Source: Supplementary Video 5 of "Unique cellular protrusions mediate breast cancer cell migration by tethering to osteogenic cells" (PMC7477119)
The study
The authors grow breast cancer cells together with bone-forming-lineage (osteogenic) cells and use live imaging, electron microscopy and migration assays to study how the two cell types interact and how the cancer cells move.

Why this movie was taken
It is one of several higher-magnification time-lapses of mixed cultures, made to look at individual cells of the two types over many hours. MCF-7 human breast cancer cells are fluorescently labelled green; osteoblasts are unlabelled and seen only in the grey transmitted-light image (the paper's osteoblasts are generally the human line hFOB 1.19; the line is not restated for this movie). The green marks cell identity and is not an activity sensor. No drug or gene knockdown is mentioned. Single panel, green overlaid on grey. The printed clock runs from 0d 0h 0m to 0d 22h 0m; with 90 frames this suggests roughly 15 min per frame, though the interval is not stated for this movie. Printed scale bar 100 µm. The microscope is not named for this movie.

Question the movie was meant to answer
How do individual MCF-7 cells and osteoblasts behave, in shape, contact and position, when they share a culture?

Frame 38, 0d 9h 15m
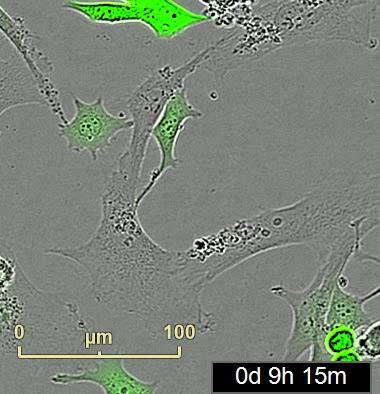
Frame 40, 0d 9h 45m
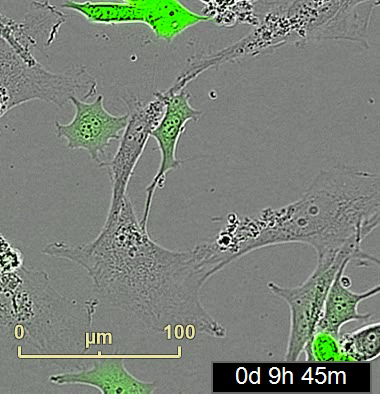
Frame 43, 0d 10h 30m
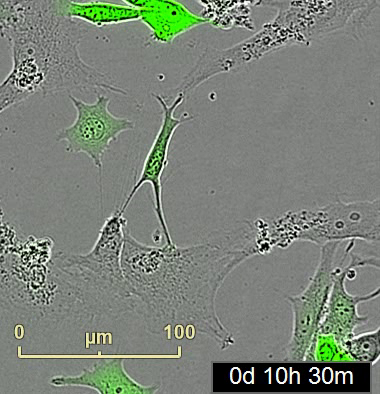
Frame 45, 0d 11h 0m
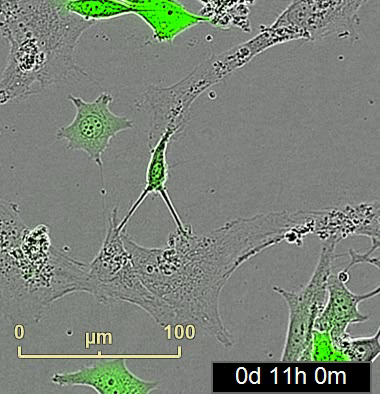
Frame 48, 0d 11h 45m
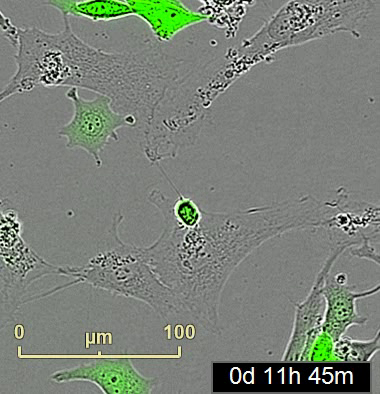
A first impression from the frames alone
An osteoblast's rear recoil is followed by detachment of a spread MCF-7 cell, its shortening along two strands and its rounding onto the osteoblast. Seen: the MCF-7 body barely travels for about 10 h while one process ends on an osteoblast. Between 10h15 and 10h30 the trailing osteoblast's rear recoils and the cancer cell narrows and shifts the same way, now tied by two straight strands. Its far end lets go by about 11h, the strands shorten or thin, and it is round at the osteoblast's edge by 11h45. Inference: osteoblast traction may break the cancer cell's remaining substrate adhesions, after which its own actomyosin pulls it onto the osteoblast. That would be a stepwise eviction route rather than ordinary crawling. The earlier notes describe a similar sequence in Supplementary Video 4. The junction molecule is unknown.

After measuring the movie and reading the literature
Tethered cancer cell pulled loose onto bone-forming cell
In one movie, a breast cancer cell held by threads to bone-forming cells stays put for hours, then comes off the dish within about an hour and ends as a ball on one of them; the paper already describes this kind of abrupt tethered movement, and two other cancer cells balled up without being tethered.

The causal tests (cutting strands, measuring traction, blocking myosin, comparing rounding rates) cannot be run on these movies, and the one comparison available, rounding without a tether, went against a special eviction route. What follows is one event.

A spread MCF-7 cell sits almost still for nearly ten hours (net 5.9 um, frames 3-42) while one process ends on an osteoblast. Between 10h15 and 10h30 the rear of a second osteoblast, lying against it, snaps back about 67 um. In that interval the cancer cell narrows and shifts 17 um toward it, now on two straight strands. The older strand, to the leading osteoblast, shortens 49, 43, 36, 30, 12 um; the new one stays near 28-32 um, thins and is lost. The upper end comes away between 11h00 and 11h15, leaving a fine fibre to a third osteoblast. The cell is round by 11h30-11h45, then is carried about 107 um. An untethered neighbour does not change meanwhile, so the event is real.

Against a simple pull: the cell was already narrowing before the recoil, its body stalls for a frame before release, and the shortening strand's anchor moves toward the cell.

A tethered cell ends round on an osteoblast in 3 of 4 close-up co-culture movies, one cell each. The order is not reproduced: Video 4 jumps 88 um in one unseen 45-min interval and ends as a doublet, perhaps dividing; Video 6's cell travels as a spindle for about ten hours before rounding. In Video 3 the strand leaves the osteoblast and regresses. Two cells round without a tether: the left cell here, 674 to 254 um2 in 1.25 h, and one in Video 3 in about 2 h.

The paper already presents this movie as migration-by-tethering, with co-migration "in an abrupt manner"; Fig 2b shows a tethered cell becoming round at the osteoblast, and the junction is described as E-cadherin to N-cadherin with Cx43. Actomyosin rounding after partial adhesion loss is shown in HeLa cells in PMC10165398. What remains unstated is the order of steps in this one cell, at 15-min sampling. I commit to tether pull plus generic de-adhesion rounding (about 65%), with intrinsic rounding steered by tethers the main rival (about 25%). The useful next test is the rounding rate of tethered, untethered and monoculture cells at one magnification.

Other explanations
1. Intrinsic rounding or retraction with tethers only steering it, about 25%. For: left cell rounds in place in 1.25 h (674 to 254 um2, f81-86) after its last clear osteoblast contact (about f78-79) and before the next osteoblast reaches it (about f85); Video 3 upper-right cell goes 3373 to 828 px2 over f56-62 (2 h) with no osteoblast nearby; similar final size (about 210-250 um2); narrowing before the recoil. Low serum (0.2% FBS) may favour it (inference). Against: directed shift in the recoil interval; the left cell moves only 8.9 um net and shrinks symmetrically.
2. Mitotic rounding, about 5%. For: Video 4's carried cell is a round doublet at f38-39, so division may contribute there. Against here: round from 11h30 to 22h whenever clearly in view, no division seen.
3. Death or anoikis, about 5%. For: small, dark, persistently round. Against: sharp outline, microspikes, no fragmentation or loss of green to f89. No viability marker exists.
4. Drift, focus or splice: excluded for this window.

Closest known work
Nearest: PMC7477119 (source, opened): same movie and phenomenon, tethered abrupt co-migration. Left as new: only the order recoil, one tether shortening, release, rounding, in one cell.
PMC10165398 "Dynamics of cell rounding during detachment" (opened in passages): partial loss of substrate adhesion in interphase HeLa triggers ROCK/actomyosin cortical remodelling that drives further adhesion loss and rounding with retraction fibres. Same: the proposed second step and its look. Differs: mainly enzymatic de-adhesion, no cell pulling.
PMC3296689 (abstract only): MCF-7 and fibroblasts form heterotypic adhesions involving cadherin-23; no pulling or rounding in the abstract.
PMC5497824 (abstract only): heterocellular cadherin review.
The paper on fibroblasts leading cancer cells by E-/N-cadherin junctions was searched by title and not retrieved; it is cited second-hand in the source introduction.

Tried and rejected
First automatic track merged cells and was discarded; redone with windows guided by hand-read positions. The left cell's f7 area spike is a merge and ignored; its f87-88 steps are noisy. Stage drift or focus as cause: rejected. Both strands shorten: rejected for the left strand. Junction unknown: rejected from the paper. Mitosis: unlikely here, possible in Video 4. Video 4 and 6 as exact repeats of the order: not supported. Rounding rates in Videos 1 and 2: magnification too low; Video 1 does show round MCF-7 cells in monoculture. Literature searches: checks.

